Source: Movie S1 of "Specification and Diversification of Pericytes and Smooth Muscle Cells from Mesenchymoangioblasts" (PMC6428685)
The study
The authors differentiate human pluripotent stem cells in culture into several kinds of mesenchymal and mural cells, profile their gene expression, and test how they behave with endothelial cells, in contraction assays and in mouse implants.

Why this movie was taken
It is part of the in vitro vascular tube assay. Human umbilical vein endothelial cells (HUVECs) are cultured in pre-solidified Matrigel in EGM2 medium together with immature pericytes (imPCs) derived from the H9-EGFP human embryonic stem cell line. Green is EGFP and marks the imPCs; HUVECs are unlabelled and seen only in the grey transmitted-light image. One panel, one condition, with black borders at the sides. The printed clock reads 0 hr in the first frame and 30 hr in the last usable one; the frame interval is not stated. The length of the scale bar is not given for the movie (100 µm in the matching figure).

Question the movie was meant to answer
How do HUVECs and imPCs arrange themselves over time when cultured together, and where are the imPCs relative to the HUVECs?

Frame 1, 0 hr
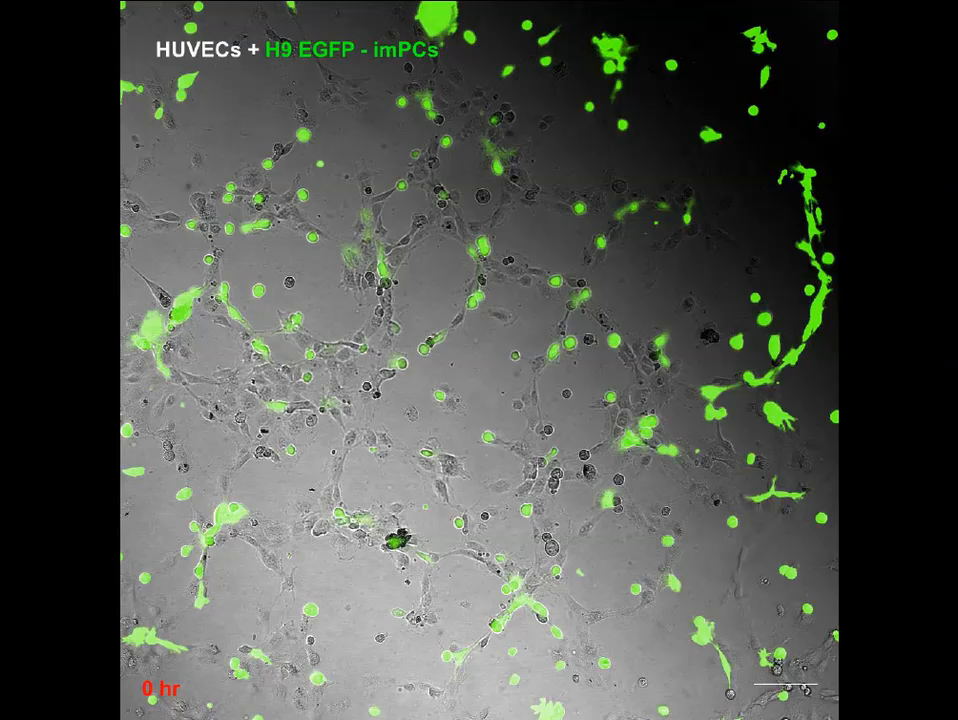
Two partners of the vessel wall are rebuilding a capillary-like network. On Matrigel, a laminin-rich basement-membrane gel, endothelial cells typically attach, pull on the matrix and one another, and align into cords, aided by growth factors such as those in EGM2. In vivo, endothelial PDGF-BB recruits pericytes, which lie along the tube and stabilise it. The movie asks whether stem-cell-derived imPCs take up such a position; their EGFP reports lineage, not maturation or contractility.

Assembly is already under way, so clock zero is probably some hours after plating: unlabelled HUVECs have spread, elongated and joined end to end into thin, incomplete cords around cell-free spaces. The imPCs lag behind. Many are still round, either alone in the gaps or attached to cords, so they have probably not yet spread. Others have elongated along HUVEC cords or gathered at branch points, and some form clumps. This early contact could reflect attraction, adhesion or chance co-settling. One long curved chain of imPCs suggests that they can align too, but transmitted light is too dim there to tell whether HUVECs lie beneath it. Scattered dark, granular round cells are perhaps unattached or dying. Nothing here shows lumens.

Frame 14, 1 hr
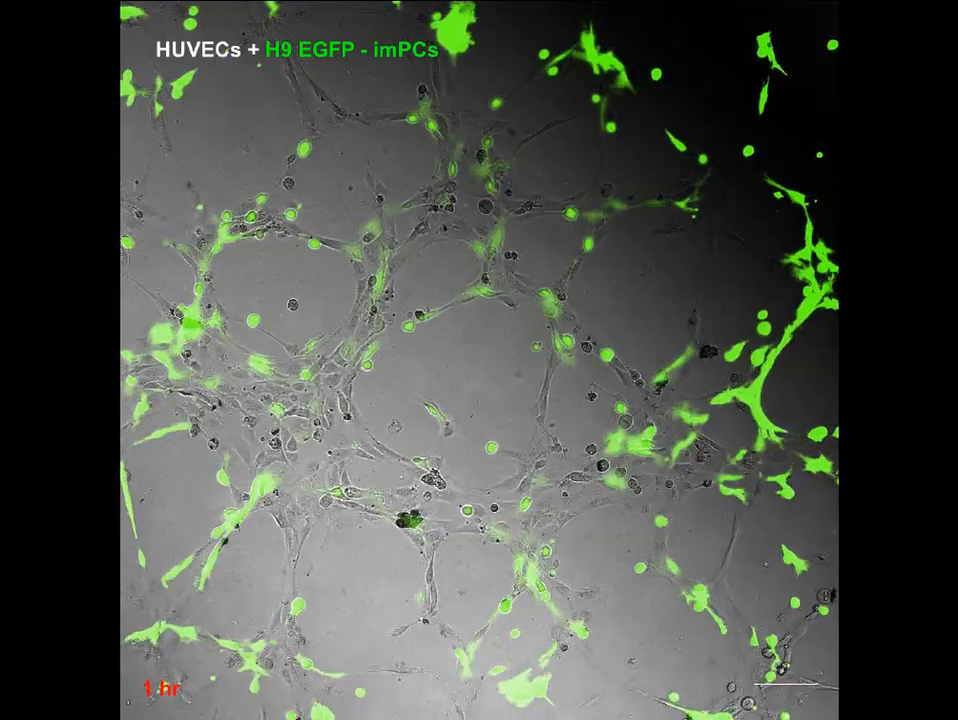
The HUVECs are tightening a loose scatter of cords into a polygonal mesh. Loosely bunched cells have drawn out into straighter, more continuous strands, and the spaces they enclose are clearer, especially in the centre. This fits actomyosin tension through cell-cell and cell-matrix adhesions, although force is not measured here.

The imPCs are catching up. Many that were round or compact have spread and stretched along HUVEC strands or into branch points, which supports the idea that round cells had simply not yet spread. Some imPCs in the gaps stay round, so contact with HUVECs or with a stiffer, remodelled matrix may help them polarise. Contact is not essential, though: imPCs with no visible HUVEC neighbour also send out protrusions.

The curved imPC chain joins a separate multi-fingered imPC below it. The junction becomes a three-way node, and the side arm then shortens as the main strand thickens. imPCs therefore probably also adhere to and pull on one another.

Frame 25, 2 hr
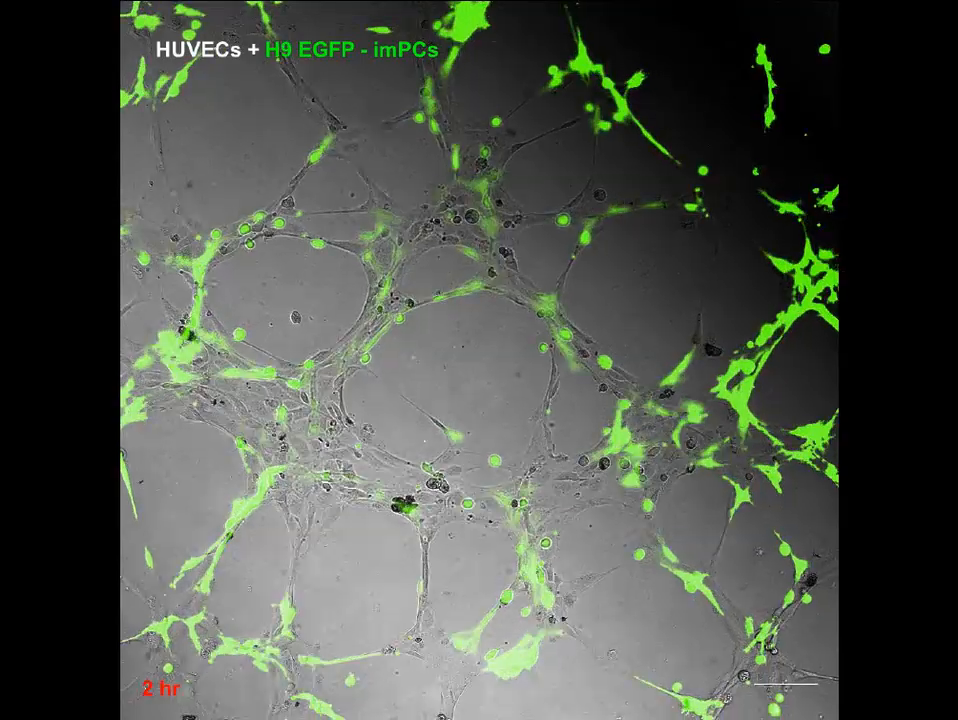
The two populations are now closing the network together. Around the central spaces, HUVEC cords are smoothing into rounder, cleaner arcs, as expected if cells pull along shared cords and loose ends are drawn in. Below the main horizontal cord, a HUVEC strand with a forked tip straightens and extends until it meets an imPC process reaching in from the side. imPCs may therefore bridge gaps as well as coat existing cords.

imPC-to-imPC assembly is the fastest change. Round imPCs beside the curved chain elongate, link end to end and attach to its three-way node, forming a second strand around a small gap, while the chain's lower end connects to neighbouring imPCs. This strengthens the case for mutual adhesion, although HUVECs beneath cannot be excluded. Elsewhere, an imPC cluster extends a long, thin process, and a round imPC stretches along a HUVEC strand. An imPC isolated in the central space stays round, so spreading still varies between cells.

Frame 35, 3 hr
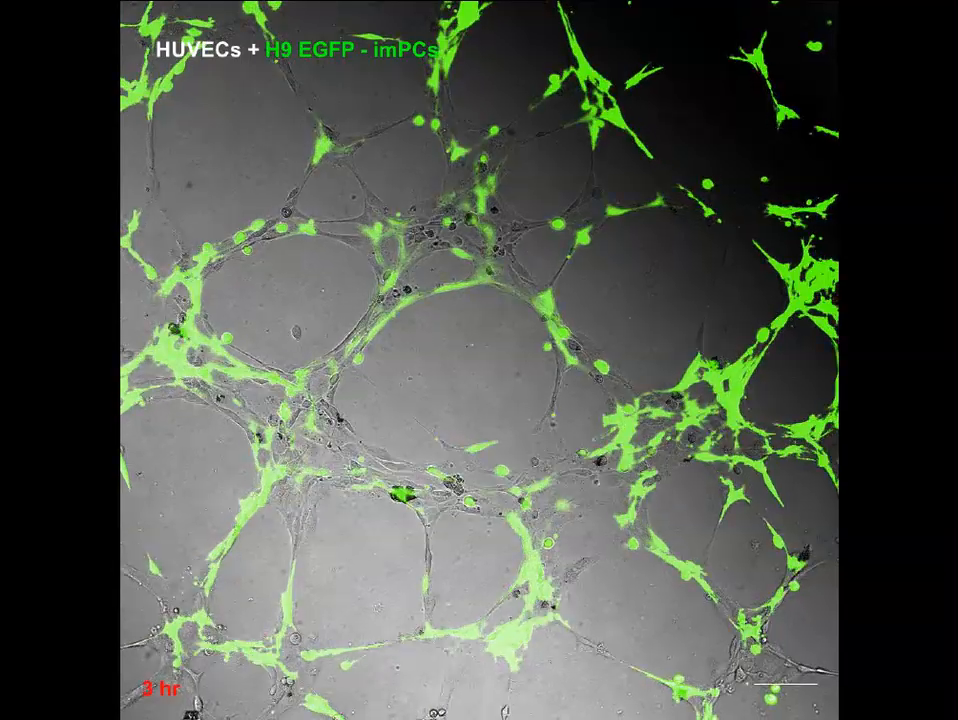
The imPCs are changing from scattered attachments into near-continuous tracts along the HUVEC scaffold. Along the upper edge of the central space they stretch into a long arc that follows the endothelial cord, and at the left junction they spread and link along converging cords. This fits contact guidance by the cord and its tensed matrix, though sharper focus may exaggerate the continuity.

imPCs also complete links. One beside the curved chain extends until it joins it, tying the chain to the neighbouring HUVEC-rich junction. Below the main horizontal cord, a broad imPC sheet sends a process to the foot of a vertical HUVEC strand, closing that polygon's base. This strengthens the case for bridging.

Remodelling also trims links. Right of the central space, a forked HUVEC strand lets one prong go: it pulls back into a short stub, while the other thins to a faint fan that still seems to reach the lower cord. The strand itself does not recoil, so a single prong lost its hold or was actively retracted. Several imPCs remain round on cords, so HUVEC contact alone does not ensure prompt spreading.

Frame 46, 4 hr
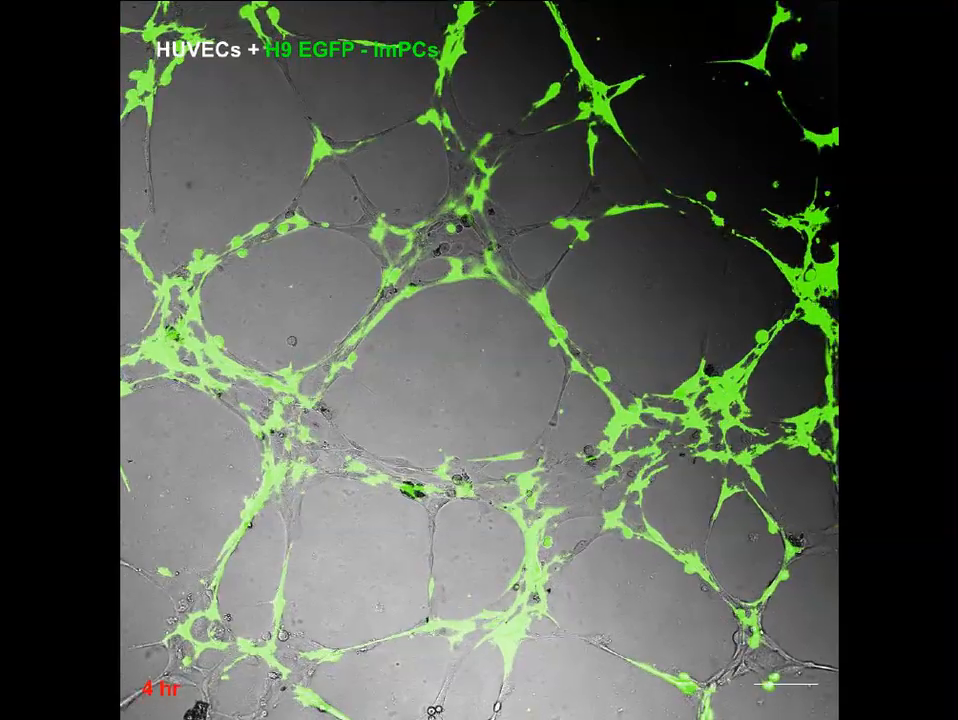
The imPCs are now joining local tracts into longer boundaries around the spaces. Right of the central space, those on the sloping HUVEC cord elongate and meet the neighbouring imPC sheet, extending coverage along that side. Above the next space, an imPC process advances late in the interval until its tip nearly touches an elongated imPC, leaving a broken arc almost closed. Protrusion and adhesion probably drive this, though HUVECs or matrix fibres could guide the tip unseen in the dark region.

The imPC sheet beside the sloping cord opens into slimmer strands around small gaps, consistent with contractile tension concentrating cells into cords. Round imPCs near the upper junction spread onto the network, so delayed spreading remains reversible.

The HUVEC strand that lost one prong keeps its hold on the lower cord: its faint fan narrows until it curves down to that cord as a thin thread. Other imPCs still sit round on cords.

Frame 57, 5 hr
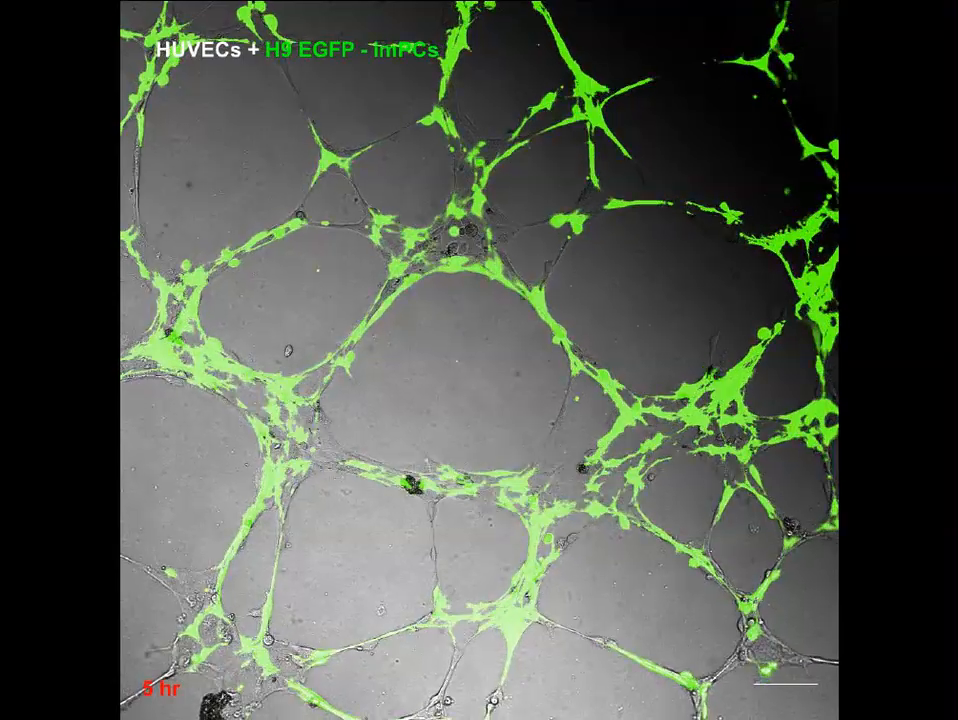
The network is now gaining and losing links at once, as expected when contractile cells compete for shared anchorage. On the right, the imPC strand joining the right-hand sheet to the edge cluster thins, then parts late in the interval, and the sheet's free end is left with a ragged tip. Tension probably overcame its adhesions, although active retraction is possible. Meanwhile the cluster's upper, multi-fingered imPC merges with the neighbouring arc strand, so that side consolidates as the other lets go. A round imPC spreads onto the broken arc, which still has gaps.

Elsewhere imPC coverage becomes more continuous. Cells along the main horizontal HUVEC cord elongate and link, reaching the tract to its right. Above, the star-shaped imPC group joins the upper junction through a thin tract that follows a faint HUVEC cord, supporting contact guidance. The thread anchoring the curved HUVEC strand in the central space fades from view as the strand itself thins, so that link seems weak, or has slipped out of focus.

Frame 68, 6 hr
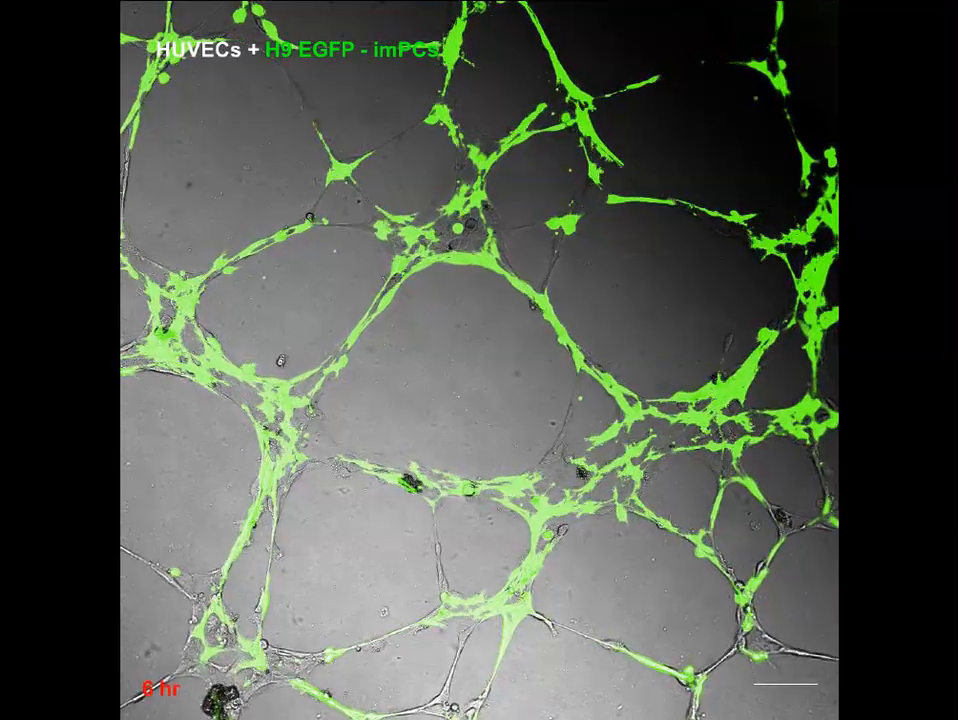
The network is now tightening, with imPCs repairing weak links and merging parallel strands. On the broken arc, the elongated imPC and its right-hand neighbours close the gap midway through the interval. Later, the edge cluster sends a thin process down toward the imPC sheet's free end and stops just short of it, so the parting at 5 hr is nearly repaired. Renewed protrusion probably explains this, perhaps along residual matrix fibres.

Faint unlabelled cells, probably HUVECs, show beneath and beside the arc, which weakens the idea that imPCs assembled there alone. The star-shaped imPC group's descending process touches the arc's left end, then withdraws and thickens into a blunt foot, so contact does not guarantee a lasting link. In the central space, the curved HUVEC strand's thin thread to the lower cord is visible again, so that anchorage had probably not been lost.

Near the upper junction, a separate imPC joins the neighbouring strand and the fragments below it become continuous. To the right, scattered imPCs consolidate into a sloping tract, while those over a small polygon round into an arch, consistent with shared tension.

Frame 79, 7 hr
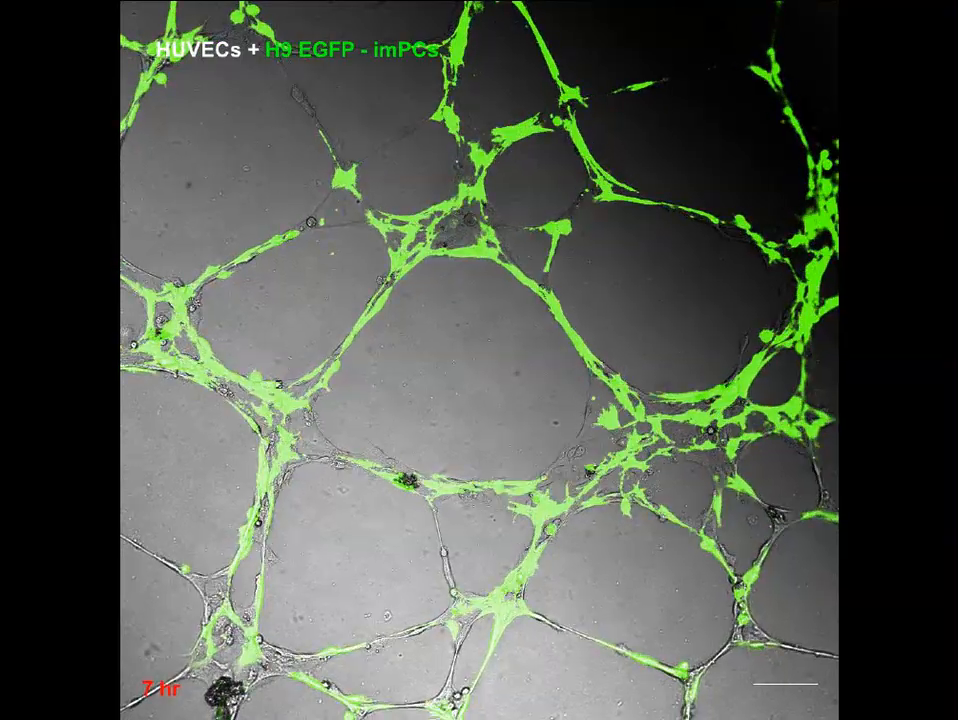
The network is now turning tentative contacts into load-bearing links. The star-shaped imPC group's blunt foot reaches the arc's left end again midway through the interval, and this time the contact holds and broadens into a shared node, nearly completing the imPC border around that space. The thin process from the edge cluster also reaches the imPC sheet and thickens into a firm bridge. Repeated probing followed by stronger adhesion probably explains both. Unlabelled cells, probably HUVECs, line stretches of that border, again suggesting a mixed cord.

Nearby, a compact imPC shows guidance most clearly: it first extends along a faint HUVEC strand toward the upper junction, then shortens that process and sends another down a second strand toward the sloping cord. HUVEC strands therefore seem to act as tracks that imPCs sample.

Links are lost too. A separate star-shaped imPC, beside the left end of the upper junction, pulls in its arms, and the arch over the lower small polygon breaks into separate cells. Contraction outpacing adhesion would fit both.

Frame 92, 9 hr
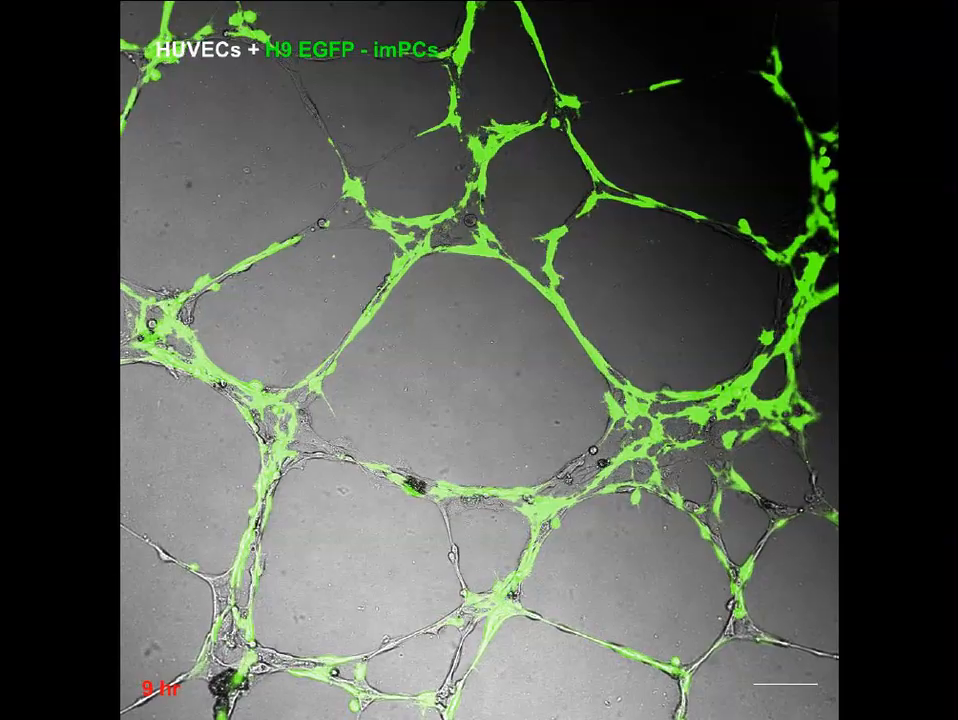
The network is relaxing into smoother, tension-bearing arcs, with imPCs building a new crosslink along HUVEC tracks. The compact imPC that sampled two strands keeps its descending process: it lengthens, thickens and joins the imPC tract on the sloping cord. Its other end then turns toward the arc's node, which sends a process back along a faint HUVEC strand. The two stop just short of each other, so a new wall is nearly complete. Persistent protrusion along endothelial tracks probably drives this.

At the same node, neighbouring imPC strands zip together into a tidy Y, and the curved HUVEC strand in the central space is drawn into its right-hand border, as expected when cords under tension merge.

Toward the top, an imPC sends a thin process along a faint HUVEC strand toward the star-shaped imPC. Right of the arc, HUVECs form a slender unlabelled cord on the gap-facing side of the imPCs, so imPC coverage remains incomplete.

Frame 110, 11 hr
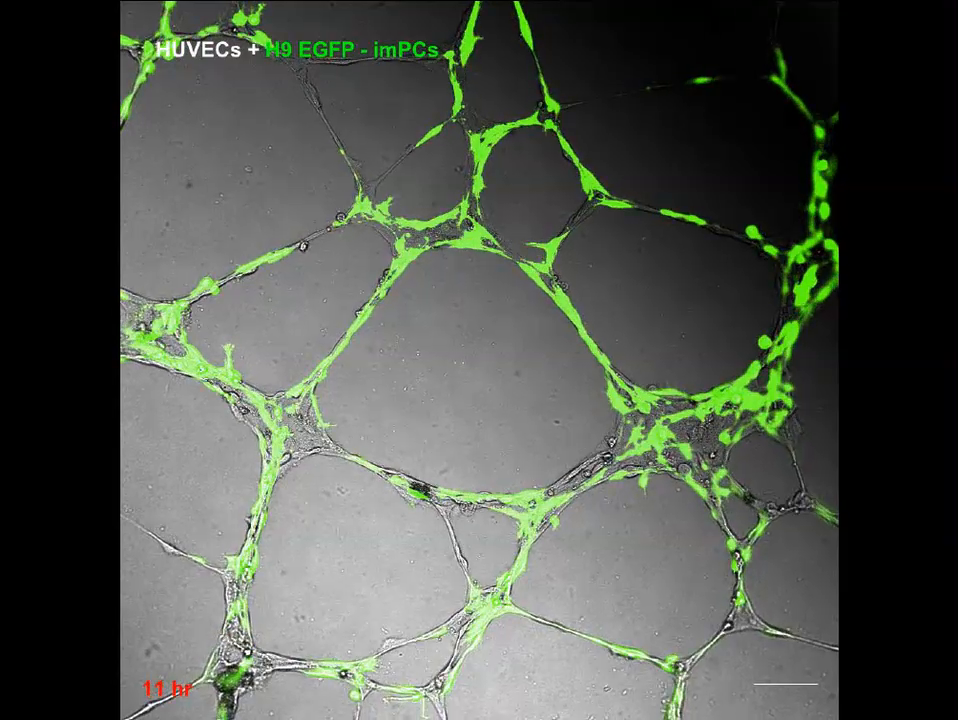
The endothelial scaffold is persisting while the imPCs on it shorten. The new wall closes midway through the interval when the compact imPC and the node's process meet. The imPCs then draw apart: the compact cell retreats to a triangular foot on the sloping cord, but unlabelled HUVEC strands still span the gap. The broken arc likewise splits into separate spindle-shaped imPCs on a continuous endothelial cord. HUVECs clearly underlie this stretch, further weakening my early suggestion that imPCs might assemble there alone. Thinner imPC coverage, possibly from contraction or redistribution, need not break a cord.

Cords also consolidate. In the left vertical cord, parallel strands zip into one, while the star-shaped imPC moves into its neighbouring junction. Several HUVEC-rich junctions now look like webs with imPCs along their edges and partly across them, including below the large right-hand space, where small openings close. Tension combined with cell-cell adhesion would favour such merging.

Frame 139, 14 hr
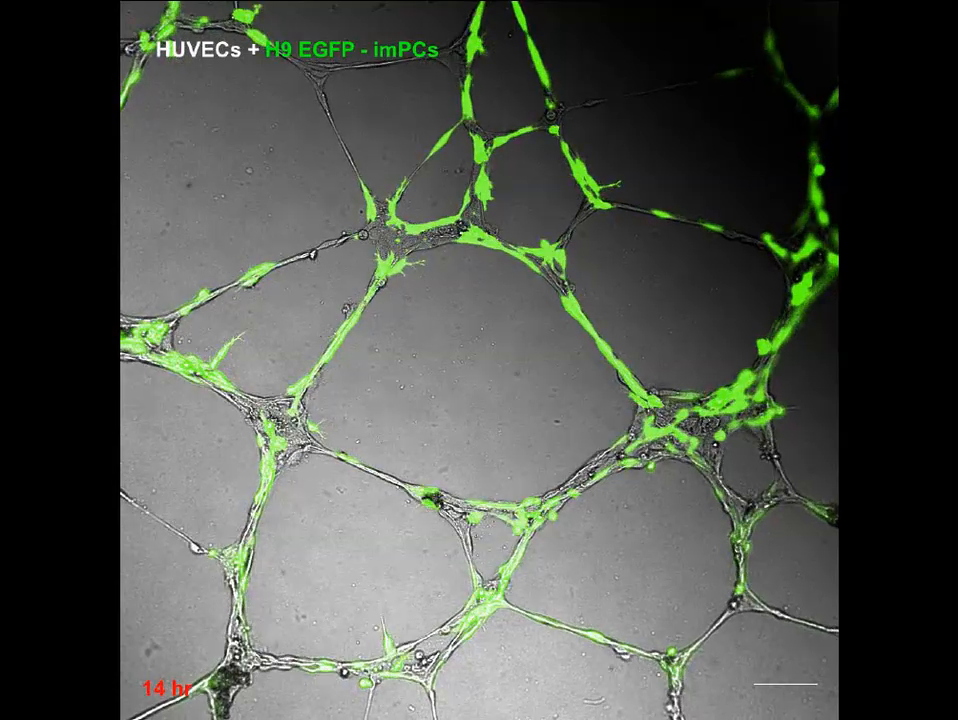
The imPCs are now moving over an endothelial framework that holds its shape. At the upper-left junction, imPCs that spanned the web draw apart and end up on its three outgoing cords, baring an intact HUVEC sheet between them. The right-hand web also becomes more exposed as its imPCs compact or shift. This strengthens the view that HUVECs carry network continuity, while imPCs pull, crawl and rearrange on top.

The clearest crawler leaves the imPC tract on the sloping cord: its tip lifts, the cell separates as a spindle, climbs along a HUVEC strand and joins the triangular foot, where both compact together. Guidance and mutual adhesion probably combine here. Two long-rounded imPCs on the right-hand border spread or flatten against it only late in the interval.

HUVEC-rich strands still merge: small openings below the right-hand web and in the lowest cord close. Nearby imPCs nevertheless hold spikes out into cell-free spaces, perhaps probing the gel.

